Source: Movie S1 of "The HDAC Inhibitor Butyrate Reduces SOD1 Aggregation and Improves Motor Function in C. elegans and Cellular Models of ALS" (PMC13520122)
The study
The authors use C. elegans carrying human SOD1, normal or with the ALS-linked mutation G85R, fused to YFP and expressed in all neurons. They test what sodium butyrate (NaB) and trichostatin A (TSA), both histone deacetylase inhibitors, do to movement, neuromuscular function and SOD1 protein in these worms.

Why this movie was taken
It gives representative examples for the thrashing and motility tests. Six labelled panels, each a separate clip showing one worm. Top row: h:Sod1 (normal human SOD1); bottom row: h:Sod1G85R (mutant). Columns from left: no drug, NaB (100 mM in the plates), TSA (150 µg/mL in the plates). There is no wild-type N2 panel. The images look like plain transmitted light; no fluorescent marker is shown. In the paper's thrashing assay, worms are placed in M9 liquid and body bends are counted for 30 s; whether every clip was filmed this way is not stated. Worm age, frame interval, playback speed and scale are not given, and magnification may differ between panels.

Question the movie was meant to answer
How do worms of each genotype hold their bodies and move, with and without each drug?

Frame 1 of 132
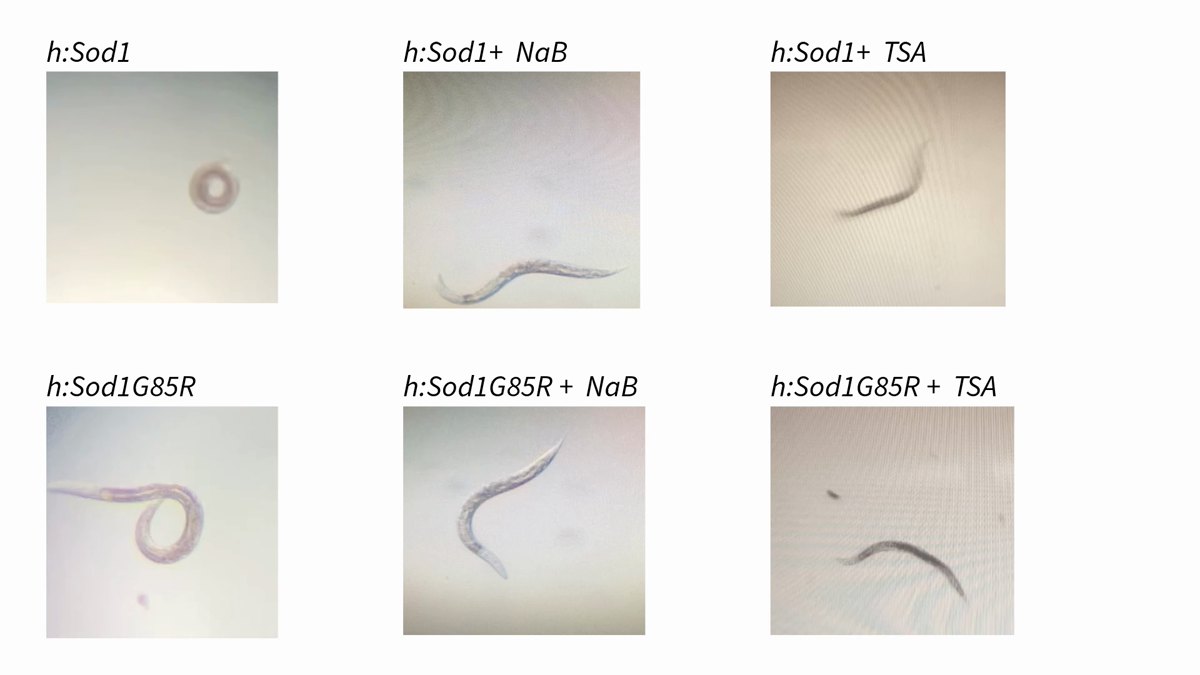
Each worm bends with body-wall muscle, one set dorsal and one ventral, driven by motor neurons of the nerve cord. Cholinergic neurons contract one side while GABAergic neurons relax the opposite side, and in a healthy worm this alternation passes along the body as a wave, which in liquid becomes thrashing. Here every neuron carries human SOD1-YFP, normal or G85R, a variant known from other work to misfold and aggregate. Butyrate and TSA block histone deacetylases, raising histone acetylation and so shifting transcription; the clips ask whether that changes how these neurons drive posture and movement.

At the start, both untreated worms are strongly curled: the h:Sod1 worm is wound into a tight closed ring, and the G85R worm has looped one end of its body while the rest stays extended. Such a coil means muscle on one side is contracting along much of the body without the opposing side pulling it open, perhaps because excitation and inhibition are unbalanced. All four drug-treated worms hold open curves, those on NaB and the h:Sod1 worm on TSA with shallow to moderate bends, the G85R worm on TSA in an arch. One frame cannot separate a lasting coil from a passing deep bend, and normal SOD1 also coils, so the mutation alone need not explain it.

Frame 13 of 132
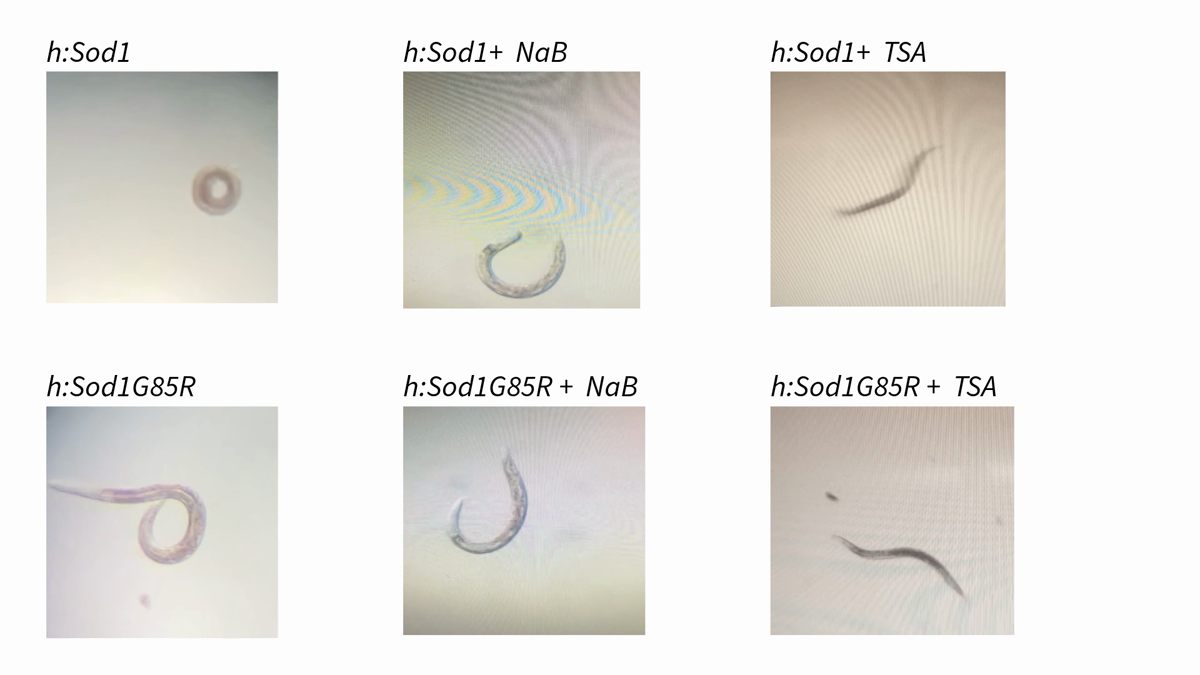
Both NaB worms are swimming: a contraction on one side travels along the body and gives way to its opposite. In the h:Sod1 worm, a bend starts at the blunter end, probably the head, and spreads toward the tapered tail until the body forms a deep C. The leading tip is already unbending. The G85R worm goes further, replacing its first bend with one on the opposite side, about half a thrash. Its motor circuit can therefore still alternate dorsal and ventral muscle.

The TSA worms also change sides at one end, each passing into a shallow S. Their images stay frozen for several frames and are then replaced whole, so these clips give separate poses and cannot show how fast or how steadily the muscle works.

The untreated worms hold their coils with only slight drift, so these are sustained postures over this interval rather than passing deep bends. Opposing muscle is not reopening them, perhaps through persistent one-sided drive. Quiescence is just as possible, since in other work worms resting in liquid hold a sharply bent posture (PMC7478975). The NaB worm's deep C shows that what differs is reversal, not curvature alone. Playback speeds may differ between panels.

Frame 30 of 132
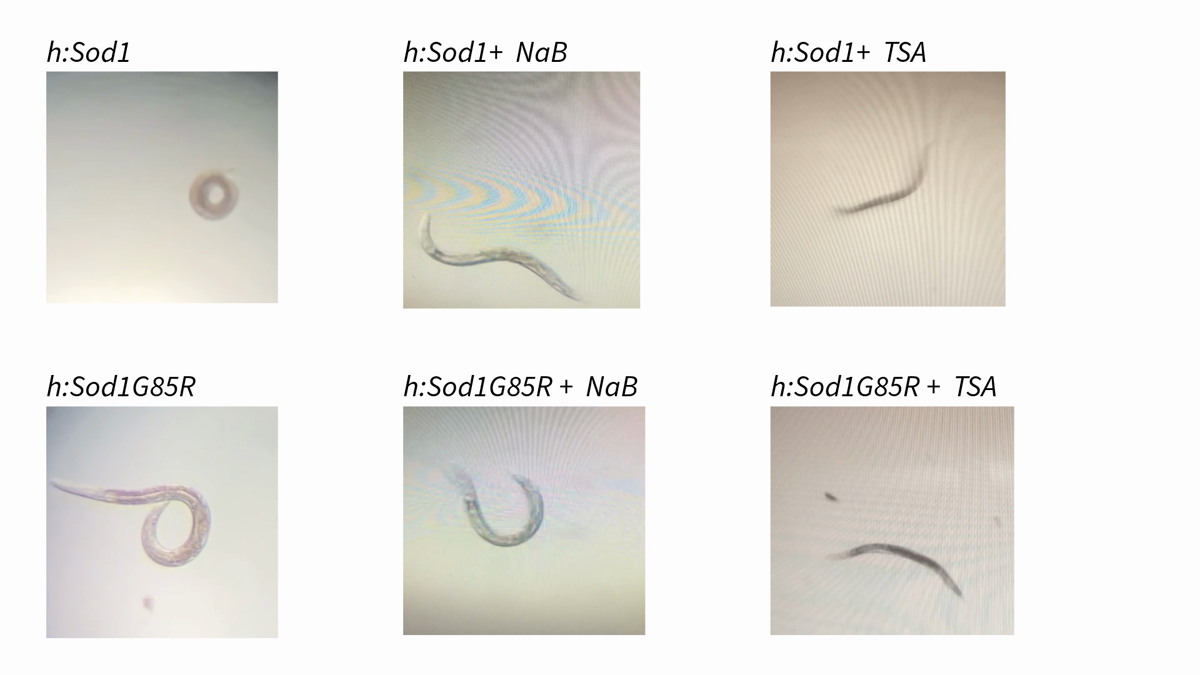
Both NaB worms reopen deep bends, so motor drive is switching to the opposite body-wall muscle. In the h:Sod1 worm the head end straightens first, then bends the other way. That bend moves back into the midbody while the head curls again toward its original side: almost a full cycle at the head, with the rest of the body following. This ordered delay fits alternating excitation and inhibition passed along the nerve cord.

The G85R worm on NaB tightens its C, lingers nearly closed, then opens, first gradually at the head and then as that end swings outward. It reaches a coil-like posture but leaves it, unlike the untreated worms, whose coils persist. Its longer dwell may reflect slow reversal, though one cycle cannot establish that.

Both TSA worms also alternate. From one pose to the next, the h:Sod1 worm's bend at the end shifts into the midbody as a new opposite hook forms behind it, and the G85R worm's S passes into an arch as its old curve moves along the body. Bends are therefore being handed on from the moving end, but they are shallower than on NaB and the far end keeps its curvature, perhaps because propagation weakens along the cord. With only a few poses recorded, their rhythm cannot be timed.

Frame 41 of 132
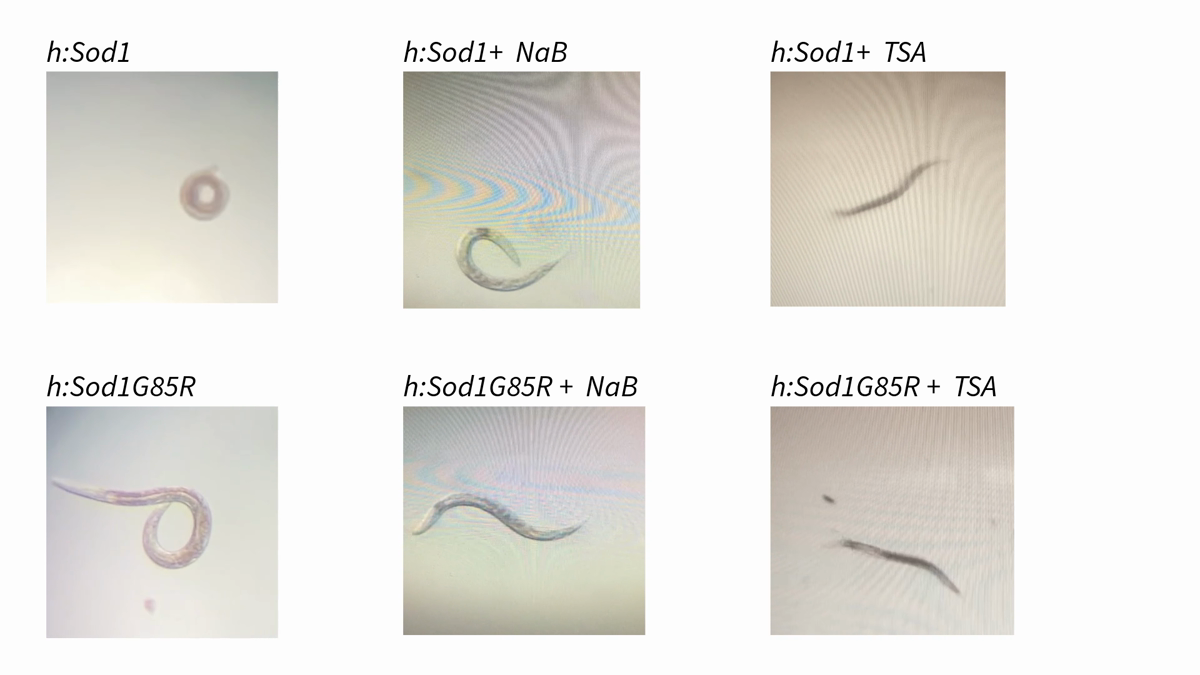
In both NaB worms, the motor circuit now carries a reversal beyond the head region. In the h:Sod1 worm, the bend that began at the head deepens, spreads back through the midbody and replaces the opposite curve behind it, until the body is nearly a loop. The G85R worm first swings its leading end outward, then bends it to the other side, while the old bend shrinks toward the opposite end. That leaves a travelling S, with muscle on opposite sides contracting in neighbouring regions. Its earlier dwell was therefore a delay, not a block.

The TSA clips add one new pose for the h:Sod1 worm, whose hooked end now bends the other way, and two for the G85R worm, which lifts one end and then largely straightens. Alternation goes on in both. The apparent holding between poses belongs to the slowly refreshed image, so it says nothing about delayed switching or weak coupling.

The untreated G85R loop does not open, and the h:Sod1 ring drifts intact, so its displacement is not evidence of swimming.

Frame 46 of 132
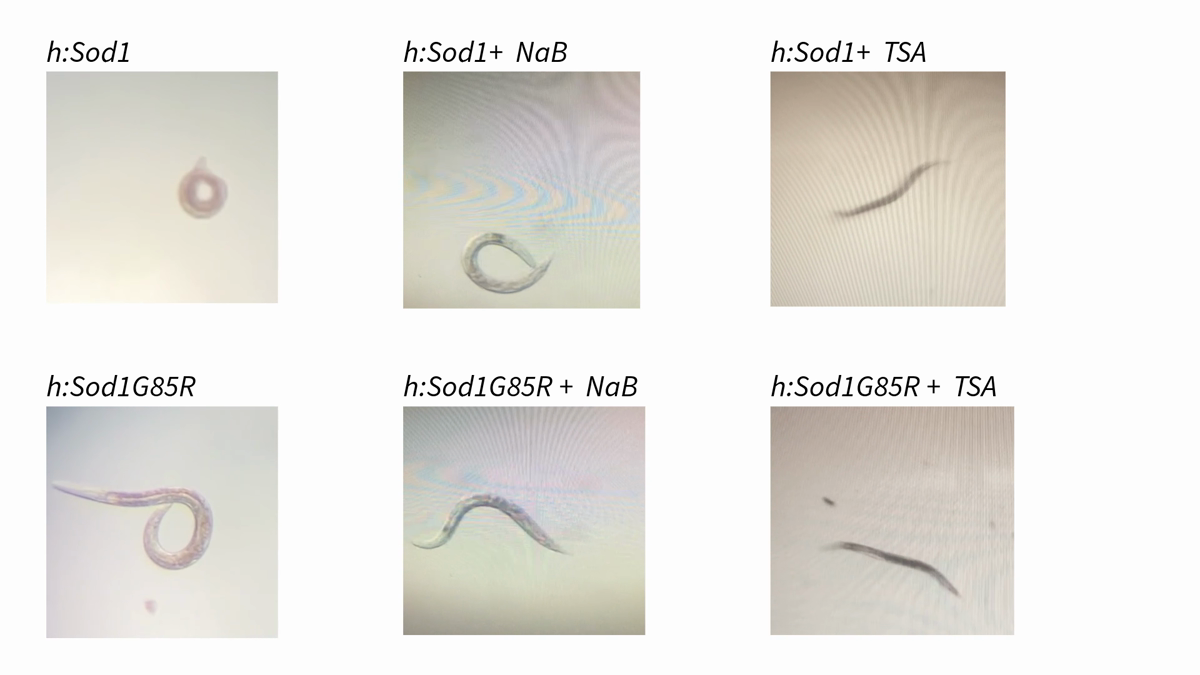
The G85R worm on NaB passes its bend along the body: the arch that sat near the leading end moves back into the midbody, the opposite curve behind it flattens out, and the leading tip already starts to turn the other way. Muscle segments are therefore switching in sequence, which supports a motor circuit still able to propagate alternation despite mutant SOD1. The h:Sod1 worm on NaB curls its head deepest inside the loop and then begins to unbend it, so the head reaches the tail as it straightens. So a closed loop can be the peak of a swimming stroke, and only reopening would set it apart from a lasting coil.

Neither TSA clip refreshes to a new pose here, so their stillness cannot be read as a pause in the worms.

The untreated G85R loop holds. In the h:Sod1 ring, the free tip lifts away from the rim and stands out more, and its base moves partway round while the rest of the ring keeps its place. That points to a local release of contraction at this end, probably the first step of uncoiling, rather than rotation of the whole body.

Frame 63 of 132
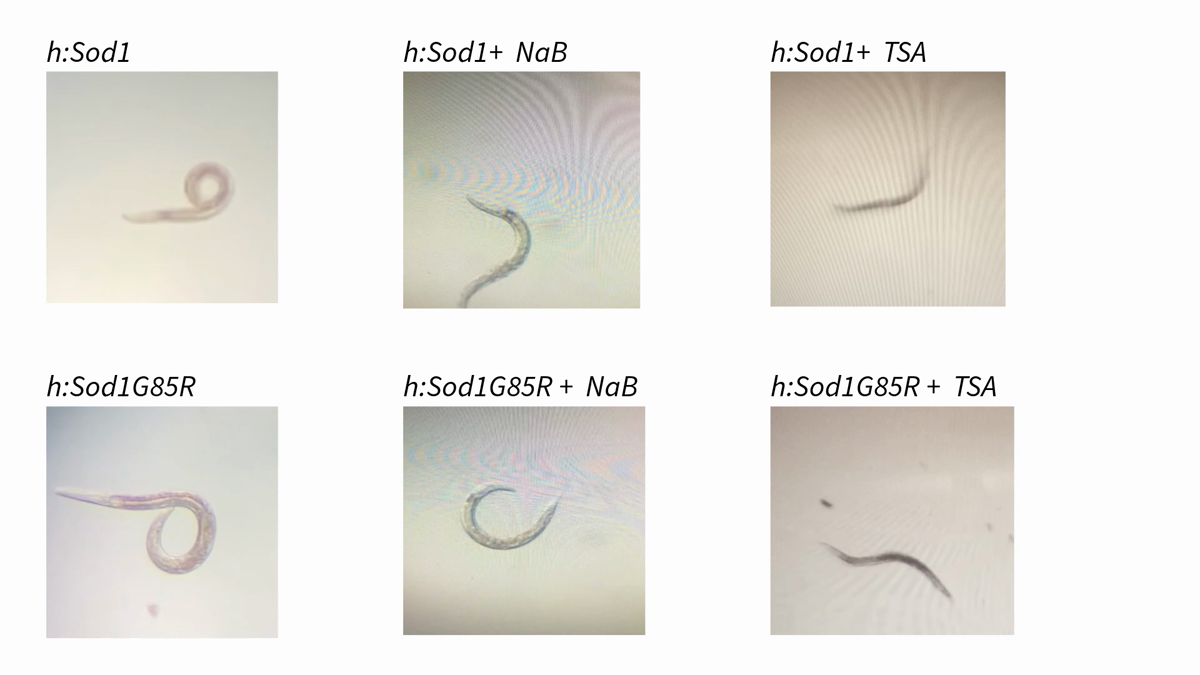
The untreated h:Sod1 worm begins to uncoil from its head. A blunt, clear end with a dark band behind it, probably the pharynx meeting the intestine, lengthens out of the ring until it lies straight, while the rest of the body stays tightly wound. The untreated G85R loop, which does not change, has a similar layout: its extended end contains the pharynx, so both worms keep the tail half coiled. One-sided contraction is therefore releasing in the anterior body, by muscle relaxation or opposing drive.

In the h:Sod1 worm on NaB, the closed loop reopens and the head end swings through to bend the other way, confirming that the loop was a stroke. The G85R worm on NaB quickly replaces its arch with an opposite C, pauses, then tightens it, completing another reversal.

The h:Sod1 worm on TSA appears nearly straight and then hooked at one end. In the G85R worm on TSA, an arch gives way to an S, and its curve lies farther along the body in each new pose. Bends are thus propagating from the moving end, though they are shallow.

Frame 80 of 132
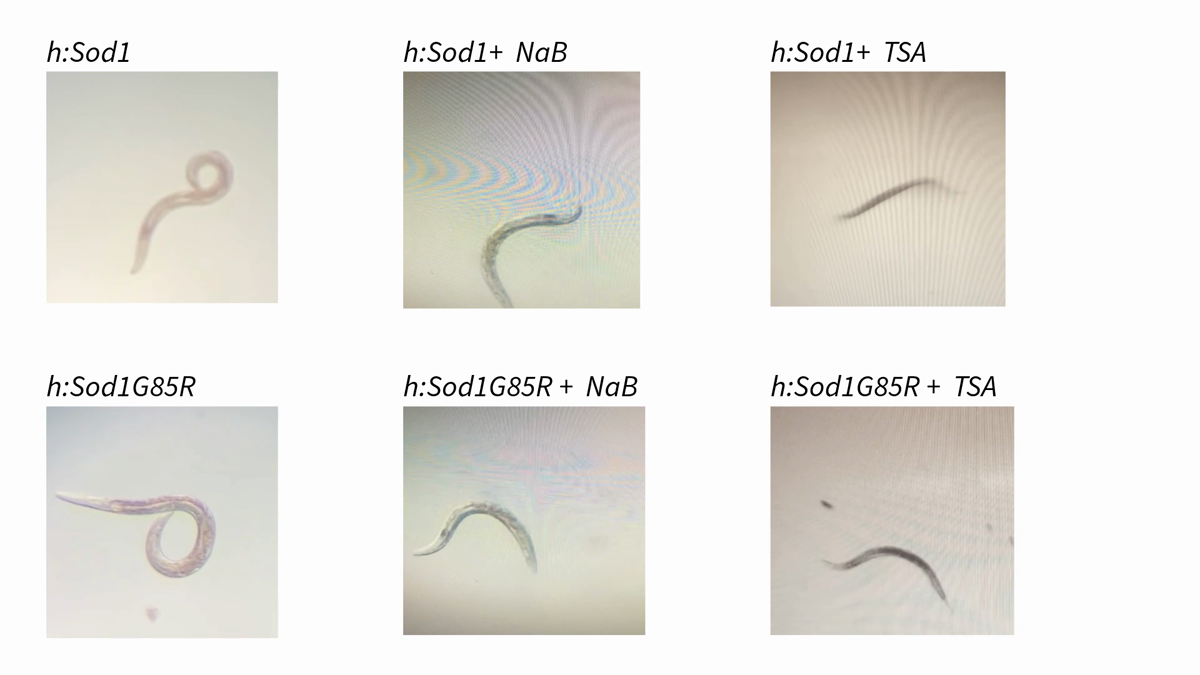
The untreated h:Sod1 worm now bends its freed head end to the side opposite its coil. That end, straight before, swings round gradually until the body forms an S with the ring still wound toward the tail. Continued curvature past straight suggests that opposing muscle is contracting, not only that the coil is relaxing. Its motor circuit can probably still reverse, but slowly and over part of the body. The untreated G85R loop barely changes.

Both NaB worms complete another reversal, each led by one end. In the h:Sod1 worm, the head straightens, hooks deeply to the other side, then flicks its tip back while the new bend moves into the midbody. The G85R worm opens its C through an S into an arch, and its tip also starts turning back. Over this interval the two make similar progress, so the mutant worm's earlier dwell was not a consistent slowing.

The two new poses of the h:Sod1 worm on TSA take it from its hook through a shallow S to a shallow opposite bend, so it completes a reversal at the moving end. The G85R worm on TSA is next seen in a deeper arch. Alternation continues in both, with its timing still hidden between images.

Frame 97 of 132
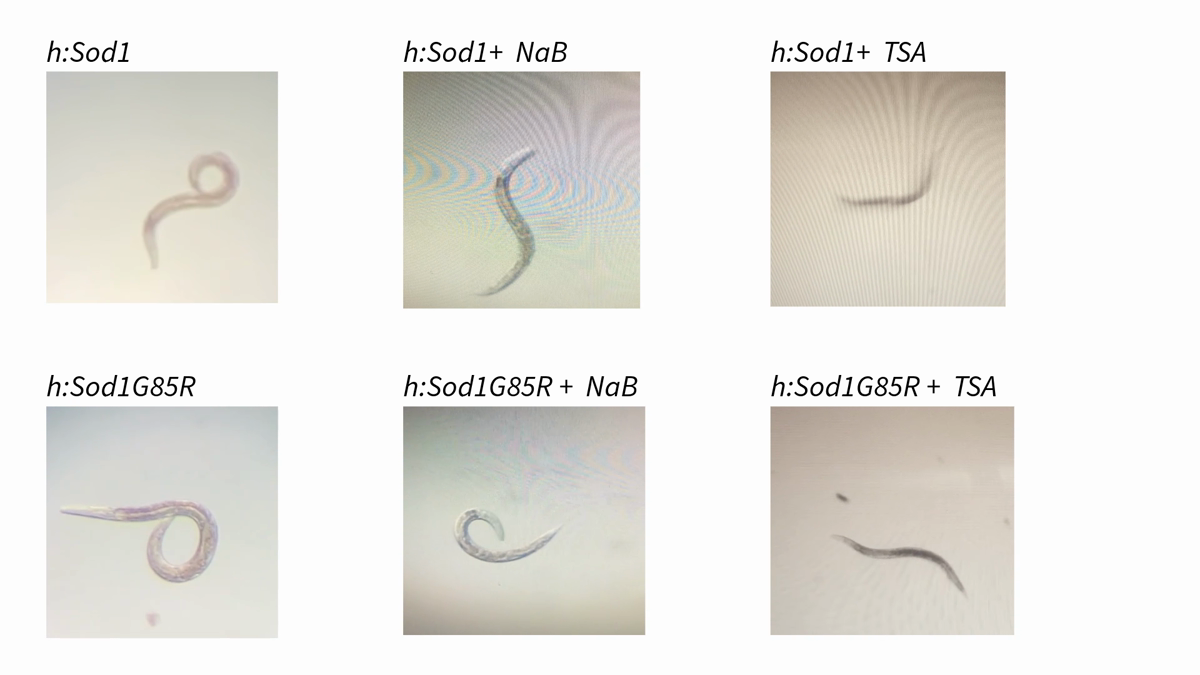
Both NaB worms start a new bend at the leading end and pass it back through the body, so successive muscle segments are still being switched in order. In the h:Sod1 worm, the head crosses to the other side, the body follows into a deep C, and the head then reverses again, leaving an S. The G85R worm's old arch fades toward the trailing end as its leading end hooks quickly the other way, then curls inward and slows. It has not reopened yet, so this may be another dwell in a deep bend.

The TSA worms also hand bends on. In the h:Sod1 worm the old arch lies farther from the moving end while that end forms a new hook. In the G85R worm the arch sits nearer the far end as the opposite curve takes its place. In both, the far end itself hardly changes, so propagation is weakest there.

The untreated h:Sod1 worm slightly deepens the bend in its head end while its ring stays closed, so recovery remains partial. The untreated G85R loop still does not open, but its head swings toward the coiled side by roughly half a body width while the loop keeps its shape. This worm is not paralysed: its anterior muscle works while the tail half holds its contraction.

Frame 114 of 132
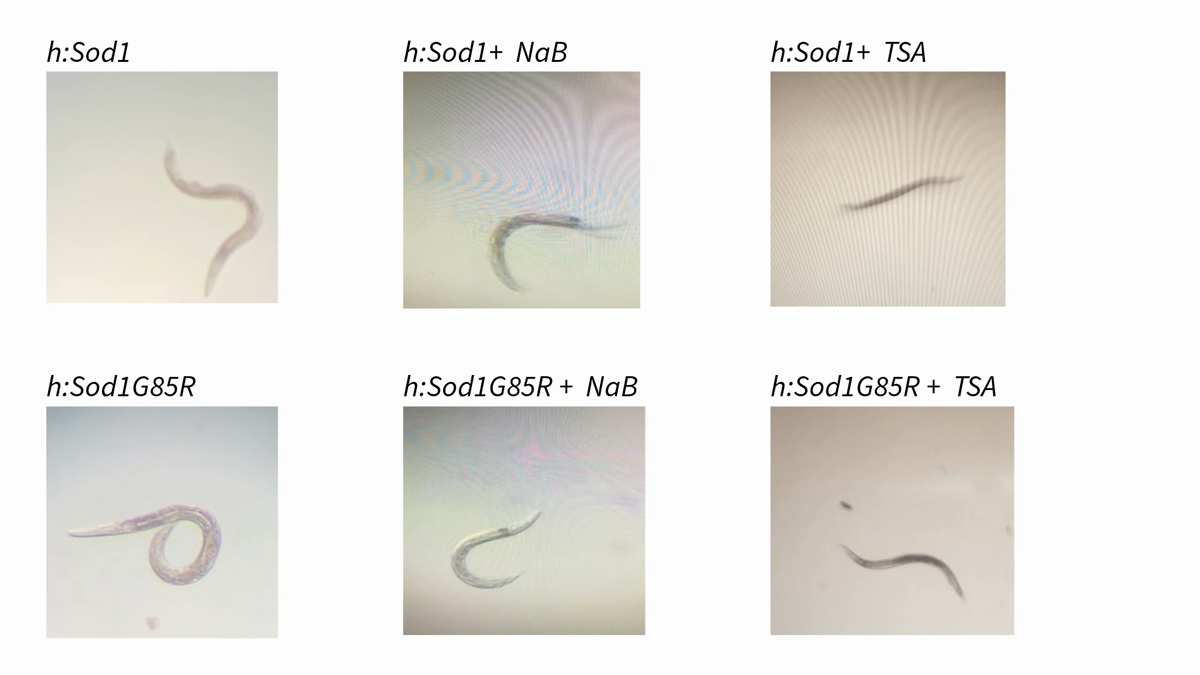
The untreated h:Sod1 worm now releases its coil completely. The ring widens, opens into a hook and straightens, then that end, which tapers to a fine point and is therefore the tail, bends to the opposite side. The coil's curvature survives as a midbody bend that moves headward, from about 60% to under 50% of body length behind the nose, while the old opposite bend at the neck flattens. Alternation is thus passing from tail to head, the order that A-type motor neurons drive in backward locomotion in other work (PMC5780044). The coil was prolonged rather than permanent, and the motor circuit can still propagate a reversal.

The untreated G85R loop alone stays shut, though one worm cannot assign that to the mutation. Its head and neck swing farther toward the coiled side and the nose briefly hooks, so anterior motor drive is present without releasing the tail.

The G85R worm on NaB dwells with its head curled inside the C, then straightens the head past the tail and swings it out, again ending a deep bend by reversal. The h:Sod1 worm on NaB bends deeply at the head, carries that curve rearward, then whips the head outward.

The TSA worms are caught in opposite phases: the h:Sod1 worm in an S and then nearly straight, the G85R worm in an arch and then an S.

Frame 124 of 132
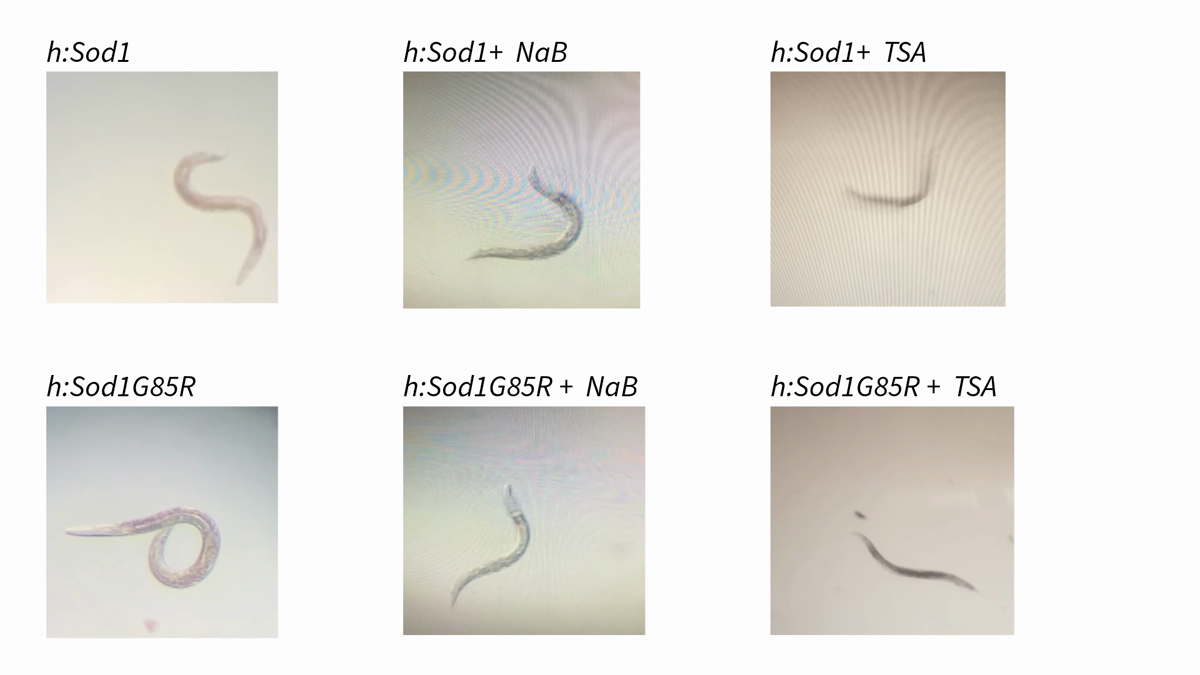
The untreated h:Sod1 worm keeps bending after its release from the coil. Muscle on the newly active side contracts further, hooking the tail deeper, while the opposite bend in the midbody moves on toward the head. A second bend travelling headward makes it less likely that the uncoiling was only passive relaxation. It also separates this worm from those on NaB, whose waves start at the head: its circuit is probably in the backward state.

Both NaB worms finish another head-led reversal. The h:Sod1 worm's head sweeps across into a new C as the old one straightens near the tail, and its tip already starts turning back. In the G85R worm, the leading end swings over and hooks to the other side while the old bend shifts rearward. That end is clear ahead of darker tissue, probably pharynx ahead of intestine, which supports calling it the head.

The h:Sod1 worm on TSA reappears with one end hooked. In the G85R worm on TSA, the arch is squeezed toward one end as the opposite curve extends from the paler, leading end into the midbody: shallow propagation again. The untreated G85R loop stays closed.

